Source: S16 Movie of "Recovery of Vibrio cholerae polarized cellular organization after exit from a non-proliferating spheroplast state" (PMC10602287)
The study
Vibrio cholerae is normally a curved rod. In L-arabinose it turns into spherical, non-proliferating, cell-wall-deficient cells (spheroplasts). The authors wash out the L-arabinose, film single cells on agarose pads, and test which cell-wall synthesis machineries matter for what the cells do next.

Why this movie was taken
It is one of a set in which a different cell-wall machinery is blocked in each movie. Here an L-arabinose-induced spheroplast (strain EPV50, a derivative of N16961) is placed, after L-arabinose removal, on M9 minimal medium with 10 µg/ml A22 at 30°C. A22 inhibits MreB, the actin-like protein that controls the Rod-complex, the peptidoglycan-synthesis complex used for elongation. There is a single panel and no fluorescent marker: each grey image is a bright-field picture reconstructed from a stack of 32 focal planes covering 1.6 µm below and above focus. One frame was taken every 5 min. No clock or scale bar is visible in the first and last frames.

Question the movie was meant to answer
With MreB inhibited, what happens to the shape, size and surface of a spheroplast over time once L-arabinose is removed, and does it grow or divide?

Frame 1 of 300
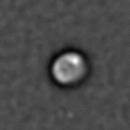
This Vibrio cholerae cell has lost the peptidoglycan wall that normally holds the species in a curved rod, so its envelope now rounds up under membrane tension and turgor. In a walled cell, MreB filaments lying under the inner membrane guide the Rod-complex to insert new peptidoglycan along the flanks, while FtsZ directs a separate machinery that builds the septum; class A penicillin-binding proteins, which can polymerise and crosslink on their own, add and repair material elsewhere. L-arabinose has been removed, so the cell should be able to rebuild a wall, but A22 blocks MreB. The experiment therefore asks what the remaining synthases can do without guided elongation: restore growth, shape or division, or none of these.

At the start the cell is a single, slightly ovoid spheroplast with a smooth, continuous outline, and it shows no pole, constriction or bulge. Its contents are uneven, with a dense, refractile spot near one edge and a centre darker than the surrounding rim. Without a label these cannot be identified; the spot could be condensed cytoplasm or a storage granule, and the uneven interior could reflect thinner cytoplasm or an enlarged periplasm, as reported in other Gram-negative spheroplasts (PMC7264237). The intact, refractile body argues against lysis, but one frame cannot show whether it is growing.

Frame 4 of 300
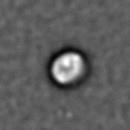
The spheroplast stays intact over these 15 minutes without measurable growth: its outer outline keeps the same size and slightly ovoid shape, with no bulge or constriction. That is too short to separate a lag, while the cell recovers from L-arabinose, from a block caused by A22.

What does change is inside. A refractile patch persists near the first edge, while a stronger spot appears further inward and another patch brightens at the opposite end, so the contents are probably mobile. Cytoplasm or granules may be shifting, or the inner membrane may be changing its folds; a slight roll or focus change could look similar. The overall brightening also affects the background, so it does not show the cytoplasm becoming denser. On one flank the bright body fades gradually into a broader dark margin. Bright field cannot prove what that is, but fluid-filled periplasm fits: in an untreated spheroplast of the same study, a periplasmic marker fills a crescent along one flank in the same way.

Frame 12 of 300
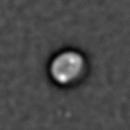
The spheroplast is still holding its volume rather than growing. By 55 minutes after the start, its outline and ovoid inner body match those of frame 4 to within about 1-2%, with no bulge or constriction. That is not yet evidence of a block by A22: untreated spheroplasts in the same study also wait before they recover, one of them holding its size for more than three hours. Its intact, refractile body shows that the envelope is still holding without visible wall-driven reshaping.

The interior remains mobile. One dense spot keeps returning at the same end of the body, while others appear, shift and fade on the opposite side from one frame to the next. The broad dark margin stays on the same flank, making whole-cell rolling a less likely cause. Granules, perhaps polyphosphate, probably drift in the cytoplasm or move in depth.

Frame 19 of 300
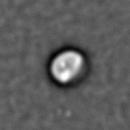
The spheroplast still shows no net growth or reshaping at 90 minutes. Its outline and ovoid body match the previous note, and the broad dark margin stays on the same flank, so no wall-directed elongation or constriction is visible. The delay is lengthening, but a slow recovery from L-arabinose would still look the same as a block by A22.

The contents behave as if one inclusion is held and another is free. One dense spot stays at the same end, though its shape varies. A smaller spot appears first near the opposite end, then along the flank beside the dark margin, then on the far flank, and now nearer the centre. With five minutes between images, these could be one granule or several. The spot mostly skirts the darker centre, perhaps because the nucleoid excludes it. Such mobility suggests a fluid cytoplasm; in other bacteria, metabolic activity helps large particles move, but motion alone does not prove this cell is recovering.

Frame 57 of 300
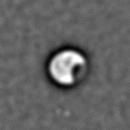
The spheroplast has left its standstill: it now enlarges and remodels together. Its outline gains about 12% in projected area between 90 and 280 minutes, mostly after 200, while its cytoplasm becomes a crescent around a pocket on the flank that held the broad dark margin. That flank still fades gradually at first, flattens into a straight, sharp edge by about 185 minutes, turns concave by 215, then deepens into a dark notch with a faint outer rim closing it off. The pocket therefore seems to lie within the cell and is probably enlarged periplasm: in an untreated cell of the same study that carries markers for both compartments, a hollow like this holds the periplasmic marker and little of the cytoplasmic one. The inner membrane is probably bending inward while the outer membrane stays outside it.

The crescent's two arms spread along the envelope. New inner membrane and cytoplasm may be expanding around the fluid, or fluid may be collecting in the periplasm; a slow roll could also make the pocket clearer. Untreated cells grow angular and put out corners as they form such a pocket, whereas this one stays round. Neither rod-like elongation nor septation is visible: a cleft on one side, inside an unpinched envelope, is not division.

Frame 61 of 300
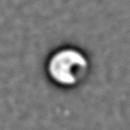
The cytoplasm keeps wrapping around the pocket as the outline continues to creep outward, by nearly 2% in projected area in 20 minutes. By 300 minutes both arms of the crescent, most clearly the one that was blunter, reach a little further along the envelope, so the mouth between their tips narrows and the notch changes from a slanted slit to a rounder hollow with a slightly deeper base. The shift is gradual. Overall brightening in the last image exaggerates the contrast, but the arms were already advancing before it.

Fluid entering the periplasm would enlarge the pocket but would not by itself draw its mouth closed, so the inner membrane is probably gaining area, or spreading along the outer membrane, as the whole cell enlarges. A slow roll remains possible. Two darker patches inside the cytoplasm persist in roughly the same places, unlike the earlier wandering spots; they could be nucleoid regions or thinner cytoplasm. There is still no elongation or constriction of the whole cell.

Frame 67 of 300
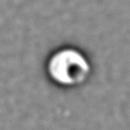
The cytoplasm is now closing around the pocket, turning it from an open notch into a nearly enclosed, vacuole-like compartment. Over these 30 minutes the hollow rounds up and widens while the two arms creep along the envelope. In the last 10 minutes a faint, refractile patch appears in the mouth beside the shorter arm and strengthens. It is probably a thin lobe of cytoplasm bridging the gap, though a membrane vesicle or cytoplasm from another depth could look the same. The pocket widens while its mouth closes, which fits inner membrane gaining area around trapped periplasmic fluid; a slow roll is still possible.

The enlargement speeds up and becomes lopsided. The cell gains nearly 5% in projected area in half an hour as the longer arm steadily pushes its edge outward, leaving a blunt corner beside the mouth while the opposite side stays put. The envelope therefore seems to yield mainly where cytoplasm is advancing; this is not yet rod-like elongation, and no constriction is visible. The darker patches in the cytoplasm shift and fade, so they are less stable than I suggested.

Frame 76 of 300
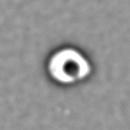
The cytoplasm has now nearly surrounded the pocket, leaving it as a round, vacuole-like compartment joined to the envelope by a thin neck. The faint patch in the mouth lingers until about 345 minutes; within the next 5 minutes refractile material fills that space and joins the longer arm. This supports a thin lobe of cytoplasm rather than a separate vesicle. The arm then thickens, and by 370 minutes the pocket has rounded up and moved inward, with the neck still visible beside the shorter arm at 375 minutes.

The pocket probably remains periplasmic fluid bounded by inner membrane, rounding as that membrane closes around it. The study's authors describe periplasmic engulfment in untreated recovering cells, so this step does not seem to need MreB. Whether the neck is open or sealed is unresolved. A roll could also centre the pocket, but the neck and the opposite envelope barely move.

The envelope beyond the thickened arm bulges slightly further into a rounded corner. The burst of enlargement ends with the closure: projected area peaks near 350 minutes, a little over a fifth above the start, then levels off. The small dent at the neck is not a septum, and there is still no rod-like elongation.

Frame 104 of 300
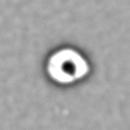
The cytoplasm is gaining room at the expense of the pocket, while the spheroplast as a whole barely enlarges. After staying wide until about 420 minutes, the pocket shrinks gradually to 515 minutes and changes from nearly round to a teardrop. Its tip still points to the small dent in the envelope, although the neck has become mostly refractile. The last image is brighter and exaggerates the loss, but the shrinkage was already clear by 470 minutes.

The inner membrane has therefore probably pinched the neck almost shut while remaining tethered there. Fluid could be leaving through a remaining opening, or water could be crossing the inner membrane as the cytoplasm swells or grows; a slight tilt could contribute.

The blunt corner persists without advancing, so the local growth I suggested has not continued. An off-round shape held this long hints at a stiff envelope, perhaps with some peptidoglycan, but neither rod-like elongation nor division follows.

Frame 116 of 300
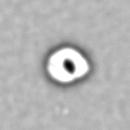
The cytoplasm keeps reclaiming space from the pocket within an envelope that does not measurably enlarge in this hour. Between 515 and 575 minutes the pocket slims gradually from a teardrop to a narrow spindle. It loses width, mainly on the side away from the blunt corner, but little of its length along the line to the dent. Part of the loss comes from brighter images, but the pocket is also narrower at 565 minutes, when brightness is close to that at 515.

A sealed compartment under tension should shrink as a sphere. Flattening suggests instead that fluid is leaving faster than inner membrane is removed, so the membrane goes slack, or that a tether at the dent holds it stretched. A tilt could narrow it too. The neck streak fades and faintly returns with image brightness, so its closure is not settled.

The outline, dent and corner are unchanged. After more than nine hours in A22 the cell keeps the roughly one-fifth extra area it gained before 350 minutes, but it has added almost nothing since, and that enlargement led to neither elongation nor septation.

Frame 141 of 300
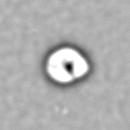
The cytoplasm continues to squeeze out the pocket, now shortening it as well as thinning it, while the envelope hardly enlarges, by little over 1% in projected area in two hours. Between 575 and 700 minutes the pocket's inner end retreats toward the dent, so a smooth spindle becomes a small, angular wedge still pointing there. The loss is slow and real: the pocket's dark core loses about a third of its area although the last image is slightly darker, which should make it look larger.

From about 615 minutes a faint streak again joins tip to dent, and it persists even when brightness is close to that at 575. This favours a lasting narrow neck or membrane tether over the brightness effect I suspected. Fluid may be draining through it, or water may be crossing the inner membrane. The angular, blurred edges suggest slack membrane folding, or a pocket growing shallow in depth.

Dent and blunt corner hold their shape. After nearly 12 hours in A22 the cell is about a quarter larger in projected area than at the start, but it has neither elongated nor divided.

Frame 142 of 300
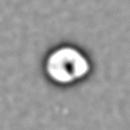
The spheroplast does not visibly change in these 5 minutes. The envelope keeps its size, blunt corner and dent, and the pocket remains a small wedge pointing to the dent, with the faint streak still joining them. The whole image is darker, which is enough to explain the pocket's slightly broader, softer edges, so they do not show it refilling.

This stability fits slow loss of fluid or slow membrane rearrangement over hours, rather than a pocket that suddenly drains or bursts. A faint patch in the cytoplasm on the side away from the blunt corner looks clearer, but it was already present in the previous image. It may be a region of thinner or less dense cytoplasm, and it gives no sign of a second pocket forming. With MreB inhibited, there is no elongation or septation, and five minutes is too short to reveal enlargement this slow.

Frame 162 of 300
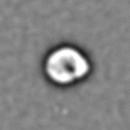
The cytoplasm stops simply squeezing out the pocket, and the two become less distinct while the envelope creeps outward by just under 2% in projected area. From about 740 minutes, the faint patch on the side away from the blunt corner lengthens toward the pocket. By 770 minutes a broad, less refractile zone surrounds the pocket's inner end, and it persists to 805. Darker images exaggerate this zone, but the pocket's core becomes paler even as the image darkens, so its loss of contrast is real. The patch I treated as minor at 705 minutes was the start of a wider change.

The pocket is probably growing shallow or spreading above or below the cytoplasm as slack inner membrane folds. Thinning cytoplasm, or nucleoid rearrangement, could also dim the zone; leakage is possible, though the bright rim and intact outline argue against lysis. In the last image the pocket's tip is blunter and the streak to the dent is less distinct, so the tether may be weakening. The dent and blunt corner persist. After more than 13 hours in A22 the cell is still enlarging very slowly, but there is no elongation or septation.

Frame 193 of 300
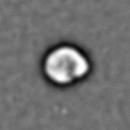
The cytoplasm no longer surrounds a distinct, deep pocket. Between 805 and 855 minutes the dark wedge shrinks toward the dent and fades, leaving a broad, mottled, less refractile zone through the cell's middle. The rest of the interval is slower. A small darker spot returns near the dent at about 900 minutes, then lengthens inward into a diffuse band beside the cytoplasm of the blunt corner.

The pocket has probably become shallow, with its fluid draining or spreading above or below the cytoplasm between slack inner-membrane folds; partial refilling could explain the returning band. Thinner cytoplasm or a rearranged nucleoid could also dim the middle, and the darker last image exaggerates it. The band now reaches the dent, so the connection there persists rather than weakening, as I suggested.

The refractile rim and intact outline still argue against gross lysis, but not against slow leakage. The dent and corner persist while the outline widens by about 3% in projected area over two and a half hours. After 16 hours in A22 the spheroplast is therefore enlarging, slowly and without elongation or septation.

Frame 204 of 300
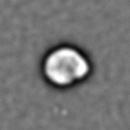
The cytoplasm loses its last distinct trace of the pocket, while the envelope keeps its shape. The dark band beside the blunt corner holds until about 980 minutes, then fades over roughly 20 minutes, its inner end first. The less refractile zone spreads into the cytoplasm on the side of the band away from the dent, so by 1015 minutes the cell's middle is a broad, mottled area with only a small darker spot. Slightly brighter images add to the fading, but not to this change in pattern.

The band's return therefore looks like a temporary fluctuation rather than sustained refilling. Residual fluid is probably spreading between slack inner-membrane folds, or the cytoplasm and nucleoid are rearranging above or below it; a small tilt could also blur it. A grey path still reaches the dent, but it is weak evidence for a tether.

The refractile rim shows no gross lysis. After nearly 17 hours in A22, dent and corner persist on an outline that goes on widening, by about 1% here and by almost a third in area since the start, without elongation or septation. Untreated spheroplasts of the same study form rods within about six hours, so a simple recovery lag is now unlikely; the slow widening fits continued biosynthesis, though swelling could look the same.

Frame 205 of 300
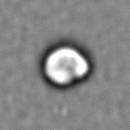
The spheroplast makes no clear change in these 5 minutes. Its envelope keeps the same dent and blunt corner at 1020 minutes, and the less refractile middle keeps its lobed outline and the small darker spot on the side toward the dent. The whole image is brighter and the dark margin weakens on the side opposite the dent, which points to a focus shift; that is enough to explain why the rim looks thicker, the mottling paler and the outline slightly wider, so none of these shows the cytoplasm filling in or becoming denser.

Because the pattern survives that shift, the dim middle is probably a real, slowly changing structure, such as shallow folded inner membrane, thinner cytoplasm or a nucleoid region, rather than image noise. The grey path from the spot to the dent also remains, so some connection there is still possible, though its nature is unresolved. The intact refractile rim again argues against sudden lysis. With MreB inhibited, there is no elongation or septation, and growth this slow cannot show in five minutes.

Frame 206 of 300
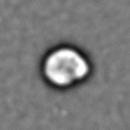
The spheroplast makes no clear change in these 5 minutes: at 1025 minutes its envelope has the same dent and blunt corner, and the dark margin is again even all round. The whole image is darker again, which is enough to explain the thinner-looking refractile rim and deeper mottling, so neither shows cytoplasm being lost or the pocket refilling.

The dim middle keeps its lobed layout through brightness swings in both directions. The small spot toward the dent is still there, and a second dark patch, on the side away from the blunt corner, stands out more but was already faintly present at 1020 minutes. This supports a slowly changing internal structure, though folded inner membrane, thinner cytoplasm and nucleoid regions remain equally possible. The grey path to the dent also persists without showing whether it is a tether.

The refractile rim still argues against sudden lysis. With MreB inhibited, there is no elongation or septation, and the slow widening seen over hours is too small to detect between two images.

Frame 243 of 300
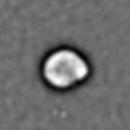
The spheroplast's interior loosens into a smoother, less compartmented state, while its envelope keeps its shape and slowly widens. The spot near the dent stretches toward it by about 1085 minutes, blurs by 1120, returns as a short band at 1150, then fades again into a diffuse zone by 1210. Coming and going over tens of minutes is a fluctuation, not sustained refilling. It probably reflects leftover periplasmic fluid or slack inner-membrane folds shifting in depth, though slight refocusing could contribute.

The lobed middle meanwhile merges into one soft-edged area, darkest now on the side away from the blunt corner. Thinner cytoplasm or a spreading nucleoid would look similar. The rim is less brilliant except at that corner, but the whole image is darker, so this does not establish loss of cytoplasmic density; slow leakage remains possible.

The dent and corner persist after 20 hours, supporting a stiff envelope. The outline gains about 3% in projected area over these three hours, a steady creep that stands above image-to-image scatter. In other V. cholerae, cells given MreB or PBP2 inhibitors also become wall-containing spheroids that gain mass without dividing (PMC8092314). There is no elongation or septation here; viability remains unknown.

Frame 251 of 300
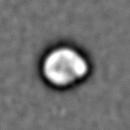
The spheroplast's interior regains some compartments while its envelope keeps its shape. Between 1210 and 1245 minutes, a diffuse dark patch on the side away from the blunt corner gradually becomes a compact spot, and a softer band toward the dent darkens slightly by the end. The loosening I described at 1210 minutes was therefore not a lasting loss of compartments. The spot may be a small fluid-filled vesicle or fold of slack inner membrane rounding up or moving in depth; a gap in the cytoplasm or a nucleoid region is also possible.

In the last 5 minutes the spot blurs and the cytoplasm looks brighter, but the dark margin also broadens and nearby debris fades. A focus shift explains this better than densification or dissolution of the spot.

The dent and blunt corner persist, and the intact refractile body shows no gross lysis. After nearly 21 hours with MreB inhibited, the cell covers over a third more area than at the start, though it gains less than 1% in these 40 minutes, and there is no elongation or septation.

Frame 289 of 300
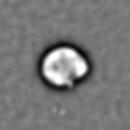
The spheroplast now remodels locally at the dent while the whole cell goes on enlarging, by over 6% in projected area in three hours. A small, moderately refractile lobe appears on the side of the dent away from the blunt corner. The dark margin there pales slightly first, then the lobe emerges within about 10 minutes around 1280 and already crosses most of the margin by 1285, where it stays to 1440. From about 1375 minutes, the cleft between lobe and corner deepens into a dark notch running inward.

The lobe is probably a bleb of membrane or cytoplasm at a weak spot where the old neck met the envelope; its quick appearance, followed by hours without extension, fits something giving way rather than steady outgrowth. The notch may be periplasmic fluid gathering again as the inner membrane folds in. Leaked material or a fold at another depth could look similar. A one-sided cleft beside a tiny lobe is not a septum or new pole.

The compact spot sharpens by 1280 minutes and persists, supporting the earlier focus-shift explanation for its blurring; a second spot comes and goes. After 24 hours in A22, refractility argues against gross lysis, and the cell grows or swells without rod-like elongation or division.

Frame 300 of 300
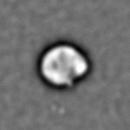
The spheroplast ends the movie intact and still slowly enlarging, by about 2% in projected area from 1440 to 1495 minutes, with its rounded corner and one-sided notch in place. The small lobe beside the notch stays attached and does not extend, becoming only slightly less distinct from the body. If it is a bleb, it has therefore stalled rather than begun an outgrowth or burst. The compact spot persists, while the second, nearer the middle of the cell, shifts between a diffuse patch and a narrow streak, probably as membrane folds or thinner cytoplasm move in depth.

Over nearly 25 hours, this cell widened by about half in projected area and rearranged its interior, but it never elongated or divided. Untreated spheroplasts in the same study form rods within about six hours. That fits a need for MreB-guided wall synthesis in rebuilding a rod, while other synthases may support slow, unguided expansion; V. cholerae given Rod-complex inhibitors likewise gains mass without dividing (PMC8092314). One cell cannot prove this. Enlargement could include swelling or flattening under the pad, and a refractile body argues against gross lysis without showing that the cell is alive.

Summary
A spheroplast without a full peptidoglycan wall is held by its membranes, turgor and whatever wall remains. Normally MreB guides new wall into the flanks; here A22 blocks that step.

The cell began as a smooth, nearly round body and held its size for about 90 minutes. Its cytoplasm then turned concave by about 215 minutes and became a crescent around a pocket, probably enlarged periplasm bounded by inner membrane. The crescent's arms closed the mouth by about 350-375 minutes, leaving a narrow neck at a dent. The pocket shrank to a wedge by 700 minutes and lost its distinct form by 1015, leaving a mottled interior. A small lobe sprang up at the dent within about 10 minutes around 1280, and a notch deepened from about 1375; both lasted to 1495.

Enlargement came in phases: a burst between about 200 and 350 minutes while the pocket closed, a standstill to about 625, then a slow rise of 1-2% in area per hour to the end. In all, the outline gained about half in projected area, or a fifth in diameter. The cell stayed refractile, without gross lysis.

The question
With MreB inhibited, the spheroplast enlarges slowly but neither elongates into a rod nor divides. Its outline is about 15% larger in area at 300 minutes (frame 61), a quarter larger at 700 (frame 141) and half larger at 1495 (frame 300). Its surface changes from smooth and nearly round (frame 1) to lopsided, with a blunt corner and dent (frames 141 and 205), then a notch and lobe (frame 300). None of these is a septum.

Untreated spheroplasts in the same study pass through angular shapes and form rods within about six hours, so a simple lag does not explain this cell. One treated with mecillinam, which blocks the Rod-complex enzyme PBP2, also closes a pocket and enlarges, about threefold in area, without forming a rod. Walled cells put in A22 round up but still divide in the first hours, so the drug does not stop division at once; rebuilding shape from a sphere seems to be the step that fails. Whether enlargement here is biosynthetic growth, osmotic swelling or flattening under the pad is unresolved, and viability was not tested.

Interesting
1. The cytoplasm encloses and then displaces the pocket (frames 57-204). In an untreated cell of the study, a similar hollow holds the periplasmic marker, so periplasm is the likely identity and engulfment does not seem to need MreB. Whether this pocket ever sealed is uncertain; bleaching a periplasmic marker inside it would test that.

2. Fast enlargement coincides with closure of the pocket and then stops for more than four hours while the pocket drains. Relative to nearby debris, the burst is mainly on the corner side. The cell may have spent that time refilling its own periplasmic space with cytoplasm rather than expanding its envelope, or patchy wall made by MreB-independent synthases may stiffen some regions. The timing is clear; both explanations are speculative. Fluorescent D-amino acid labelling, with PBP1a mutants and osmotic shock, would test the second.

3. The late lobe arises abruptly near the old neck (frames 251-300), suggesting a lasting weak spot or membrane tether. I am fairly sure of the location and speed, less of a true bleb. Outer-membrane and cytoplasmic labels, electron tomography and a membrane-integrity dye could distinguish bleb, fold and leakage.

